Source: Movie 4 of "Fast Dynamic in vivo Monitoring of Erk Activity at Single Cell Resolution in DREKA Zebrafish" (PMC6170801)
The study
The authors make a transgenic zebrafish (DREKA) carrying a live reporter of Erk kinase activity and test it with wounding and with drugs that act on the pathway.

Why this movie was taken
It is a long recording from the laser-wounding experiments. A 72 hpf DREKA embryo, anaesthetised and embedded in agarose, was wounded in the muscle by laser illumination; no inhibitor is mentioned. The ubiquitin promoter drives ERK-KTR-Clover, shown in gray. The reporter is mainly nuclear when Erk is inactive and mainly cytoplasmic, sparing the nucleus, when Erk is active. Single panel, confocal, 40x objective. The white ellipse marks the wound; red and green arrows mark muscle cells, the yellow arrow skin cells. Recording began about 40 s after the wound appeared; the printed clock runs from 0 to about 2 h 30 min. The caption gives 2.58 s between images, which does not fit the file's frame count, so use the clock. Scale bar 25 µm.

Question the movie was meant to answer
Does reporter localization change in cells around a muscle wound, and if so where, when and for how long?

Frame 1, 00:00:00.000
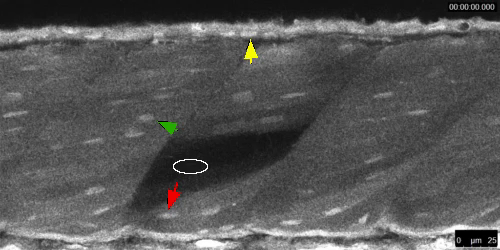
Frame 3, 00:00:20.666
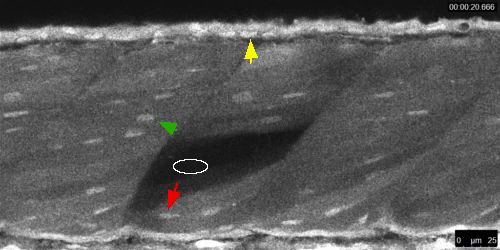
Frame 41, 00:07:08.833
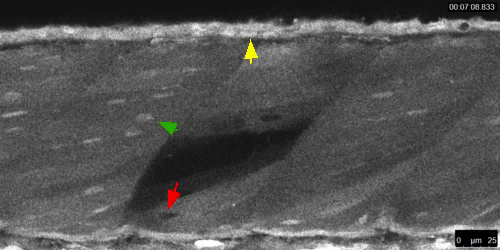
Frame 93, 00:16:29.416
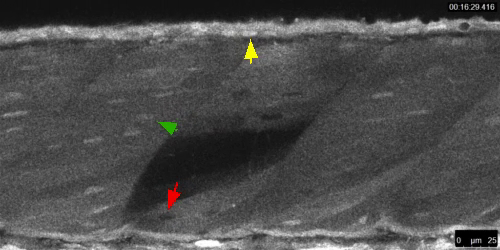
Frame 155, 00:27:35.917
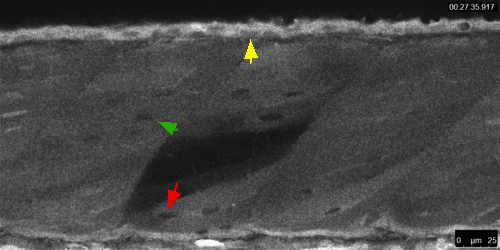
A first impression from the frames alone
The early response is two pulses: a short local one, partial recovery, then a stronger, wider one at about 15 to 21 min. Seen: nuclei higher in the wounded segment dip at about 5 min, return to level or slightly bright by 10 to 14 min, then empty more deeply by 16 to 17 min, while green-arrow cells respond for the first time at about 17 to 20 min. Nuclei touching the damage stay dark throughout. Established: Erk can pulse through negative feedback, and epithelia can relay Erk waves by ligand shedding. Inference: an immediate diffusible cue may be followed by a regenerative, relayed or secondarily released signal. The background describes one wound response and does not predict two phases.

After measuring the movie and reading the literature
Wounded muscle switches Erk on twice early
In one laser-wounded fish, six of ten early-responding muscle nuclei switched Erk on, partly off, and on again about 15 minutes later, just after the wound gap began to widen slightly; whether the widening caused it is untested.

What is untested comes first. This is one fish, with no dye for membrane damage and no deliberate second hit, so the cause of the second pulse cannot be settled from these files.

The two-step response itself is real. Ten of 22 muscle nuclei lose reporter quickly after wounding. All ten regain some by 13-14 min, and six of ten regain at least 0.06 in N/C ratio and then fall again by at least 0.12. Nucleus (293,94) goes 1.49, 0.87, 1.11, 0.73. Three nuclei beside the gap have only small second falls. In the second episode 17 of 22 nuclei respond, including 10 of 12 that had no fast first pulse. Seven of ten left-segment nuclei are flat until about 15 min, drift is at most 0.2 px and cytoplasm fades smoothly, so focus or display is an unlikely cause. The first pulse was asymmetric: it reached right-hand nuclei apparently beyond the myoseptum. Timing against distance in the second episode is not significant (rho 0.44, p 0.08), so I claim no radial wave.

The first reader proposed an early cue followed by a regenerative, relayed or secondarily released signal. I also see that the gap, steady on average from 5 to 11 min, widens by 1.4-4.0 px in five of five usable columns and peaks at 18-20 min. This starts about three minutes before the second fall. Late in the movie the gap tears at about 113 min, and 14 of the 17 nuclei fire again; the authors call that a second rupture. My preferred reading is a smaller, earlier re-opening, at about even odds. Several measurements do not favour it: the widening is slow, tissue displacement is barely detectable, the dimmed margin recovers, and gap area also rose at 103-107 min before any response. Movie 7's gap measure rose about 10% with no second pulse. Stretch without damage is not excluded.

None of 16 responders in Movie 3 or 50 in Movie 7 fire again, which argues against an obligatory two-phase programme, but both movies end at 17-18 min.

Fig. 2F prints the double hump for one cell and the late rise of another without comment. Two-wave ERK responses are known in epithelial sheets and vessels. What remains is the count, the wider second episode and the preceding gap change. The practical caution is that "distant cells respond later" in this movie may not be relay of the first signal. A dye-loaded repeat or a second laser hit at 12 min would decide.

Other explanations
1. Intrinsic two-phase response (fast cue, then regenerative or secondarily released signal). For: partial recovery then a wider response. Against: 0 of 66 responders in two other wounds, though those movies barely reach the needed time. About 0.2.
2. Stretch or muscle relaxation widening the gap without new damage, with stretch as the cue. Not separable from re-opening here. About 0.12.
3. Cell-to-cell relay of the first front. For: left cells respond later. Against: wounded-segment cells re-fire first (15.8-16.1 min), so the second episode starts again near the wound; distance order is weak (rho 0.44, p 0.08). About 0.1.
4. Autonomous Erk pulsing by negative feedback. Against: 10 nuclei without a fast first pulse fire in the same episode. About 0.05.
5. Focus, swelling, bleaching or display artefact. Against: 7 of 10 left nuclei flat in the same frames, drift at most 0.2 px, nuclear signal changes while cytoplasm does not. About 0.02.

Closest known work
Nearest: PMC6170801 (source; main text, Methods and Fig. 2 opened). Same: this movie, spontaneous re-rupture re-activating Erk at about 112 min, double hump drawn for one cell. Left as new: stating the early second pulse, its count (6 of 10 early responders; 17 of 22 nuclei in the second episode), and the gap widening that precedes it.
PMC7187325 (review; passages read): two ERK waves after wounding MDCK sheets, the first gone within 10 min, the second from about an hour. Same two-phase idea; different tissue and timing.
PMC8175085 (passages read): zebrafish vessel wounds, fast Ca-dependent then sustained Vegfr-dependent Erk; muscle and skin only transient after wounding. Different cells, hours-long timing.
PMC4337632 (passages read): ERK waves from mouse skin wounds.
PMC10632249 (passages read): commentary on planarian muscle Erk waves.
PMC6337290 (opened for wound/muscle terms, no match).
My searches showed no report of two early Erk pulses in wounded muscle; the search covers open titles and abstracts only.

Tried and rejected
Fixed-threshold gap area was sensitive to bleaching, black level and cells in the gap, so half-maximum edges were used; the areas for Movies 3 and 7 are still thresholded and unvalidated. Tile cross-correlation showed no clear tissue displacement at 12-18 min (at most about 0.1-0.2 px), and the ventral fascia moved only about 0.15 px, so bulk tissue motion does not independently confirm the widening. A first segmentation of Movies 5 and 7 gave rebounds (18 and 12) from poor masks and was discarded; stricter masks gave 0 of 50 in Movie 7, and Movie 5 was not re-measured. Column 266's upper edge fit jumps and was dropped. A wave-speed estimate was dropped because timing against distance was not significant.

